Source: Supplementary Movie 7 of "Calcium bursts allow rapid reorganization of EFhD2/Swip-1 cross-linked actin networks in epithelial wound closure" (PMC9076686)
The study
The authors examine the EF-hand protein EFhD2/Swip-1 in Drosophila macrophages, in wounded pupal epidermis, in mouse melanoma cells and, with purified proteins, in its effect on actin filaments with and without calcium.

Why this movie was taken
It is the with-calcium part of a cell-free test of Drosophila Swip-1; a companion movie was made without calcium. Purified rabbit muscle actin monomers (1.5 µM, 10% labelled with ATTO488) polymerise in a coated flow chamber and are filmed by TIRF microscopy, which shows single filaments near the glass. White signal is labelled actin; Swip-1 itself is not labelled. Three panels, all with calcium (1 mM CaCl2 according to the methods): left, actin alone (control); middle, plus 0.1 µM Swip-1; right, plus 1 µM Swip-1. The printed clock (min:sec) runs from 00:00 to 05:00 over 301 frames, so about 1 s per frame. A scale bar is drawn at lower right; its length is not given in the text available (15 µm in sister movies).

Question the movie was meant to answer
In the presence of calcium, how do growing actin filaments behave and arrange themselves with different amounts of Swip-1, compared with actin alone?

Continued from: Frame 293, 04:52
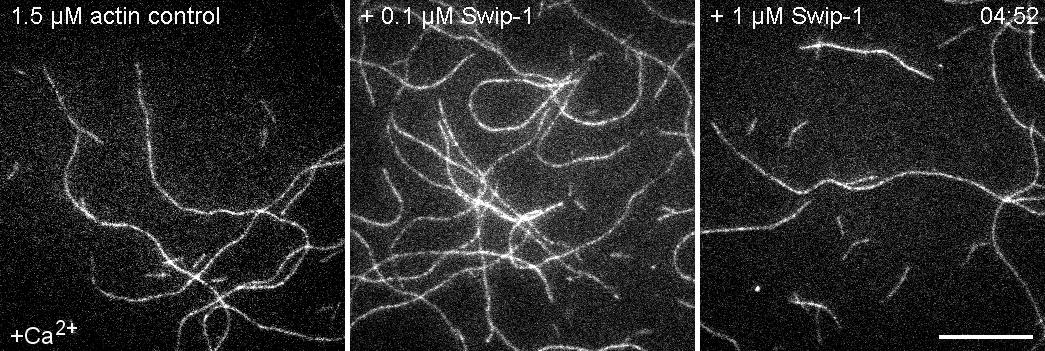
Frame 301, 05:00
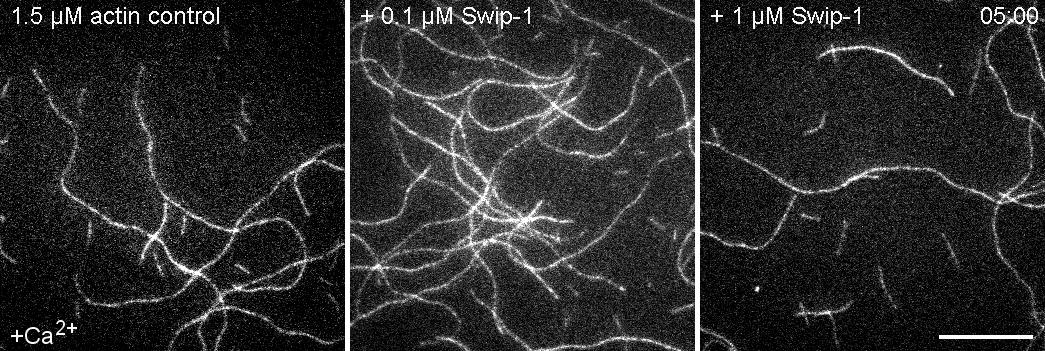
With calcium and 0.1 µM Swip-1, the network ends as a flexible mesh that is still swapping contacts. The short aligned stretch loosens after 04:52, and by 04:57 its strands radiate from a bright node where a looped strand crosses them. The older lower-right joint is a separate contact, roughly two thirds of a scale bar away; its strands still cross at 05:00, although the link is hard to follow near 04:49 and 04:53. The two upper strands cross by 04:55. One tip then swings outward and lies against the looped filament by 04:59, while a loose filament on the left meets a cluster strand by 04:57 and stays. Short-lived Swip-1 bridges would explain this, but this field also holds the most filament. Over the movie, wherever filament lengths can be matched, its crossings exceed those of actin alone only modestly, so overlap and entanglement may account for much of the mesh.

At 1 µM, the second long filament's tip leaves the main one by 04:56 and is close again at 05:00; the middle partner tilts and flattens, and the steep crossing remains. With so few long filaments, this panel cannot establish a dose effect.

Control filaments also hold short ones at their sides, so neither single contacts nor the denser mesh alone demonstrates crosslinking. Filaments grew in every condition without forming a stable, stiff bundle.

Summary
Actin monomers lengthen filaments in all three mixtures, while thermal motion bends and swings the filaments so that they meet. In calcium-bound form, Swip-1 may link filaments briefly; being unlabelled, it can be read only through their arrangement. At 00:00 each panel holds a few separate filaments. At 0.1 µM Swip-1, neighbours touch without zippering until about 01:16, then form a hinged, multi-strand network by 01:51. From 02:15 this network repeatedly gathers and loosens. Strands align into a short bundle at 03:39 to 03:50, splay by 03:52, radiate from a node at 04:14 and remain a flexible mesh at 05:00. One joint lasts from about 01:03 to the end while other contacts open and close within seconds. At 1 µM, few long filaments are present: two cross steeply from about 02:40 without zippering, while short partners tilt, flatten, leave and are captured again. Actin alone grows into a sparser lattice, also with lasting contacts: one crossing holds from about 02:29 for at least a minute and a half, and short filaments stay at its sides.

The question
The movie answers partly. With calcium, filaments keep growing at both Swip-1 doses and stay flexible, and no stable, stiff bundle forms. The 0.1 µM network looks the most clustered (02:15, 03:28, 04:14, 05:00), but that field also holds the most filament. At equal total filament length, crossings at 0.1 µM number about 1.0 to 1.4 times those of actin alone, and at 1 µM about 1.1 to 1.3 times. In the calcium-free companion movie the corresponding ratios to its own control are about 1.4 to 2.6 and 2.5 to 4. With calcium, Swip-1 thus leaves at most a weak, transient imprint, which fits the published view that calcium makes its otherwise stabilising cross-links transient (PMC10070769). The companion used half the actin, and each condition is one field, so the comparison supports but does not prove calcium's effect. Absolute growth rates also need caution: with a 15 µm bar, control growth is four to five times faster than known rate constants predict.

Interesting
First, the densest network, at the lower dose, is largely what its greater filament length would give; its crossings exceed the control's modestly only near the top of the length range they share. Confidence that Swip-1 itself builds this network is low. Preformed filaments at matched density, with and without calcium and over many fields, would test it.

Second, at 0.1 µM alignments form and fray within seconds while one joint persists (03:39 to 03:52, 04:24 to 05:00), as if many fleeting links shared load. Yet a control crossing also lasts, so persistence alone does not mean bridging. I am confident in the behaviour, less in its cause. Labelled Swip-1 could show residence times, and a coiled-coil mutant or inert crowded filaments could separate bridging from entanglement.

Third, at 1 µM short filaments sit like branches on the long one, some for over a minute, while others leave and are captured from solution (02:28 to 02:33, 03:26 to 03:39). This may be where brief Swip-1 links show best, but short filaments also stay on control filaments (04:42 to 04:52). Capture or chance overlap is likelier than true branching, with moderate confidence. Two-colour preformed filaments, with and without Swip-1, would reveal capture and compare dwell times.

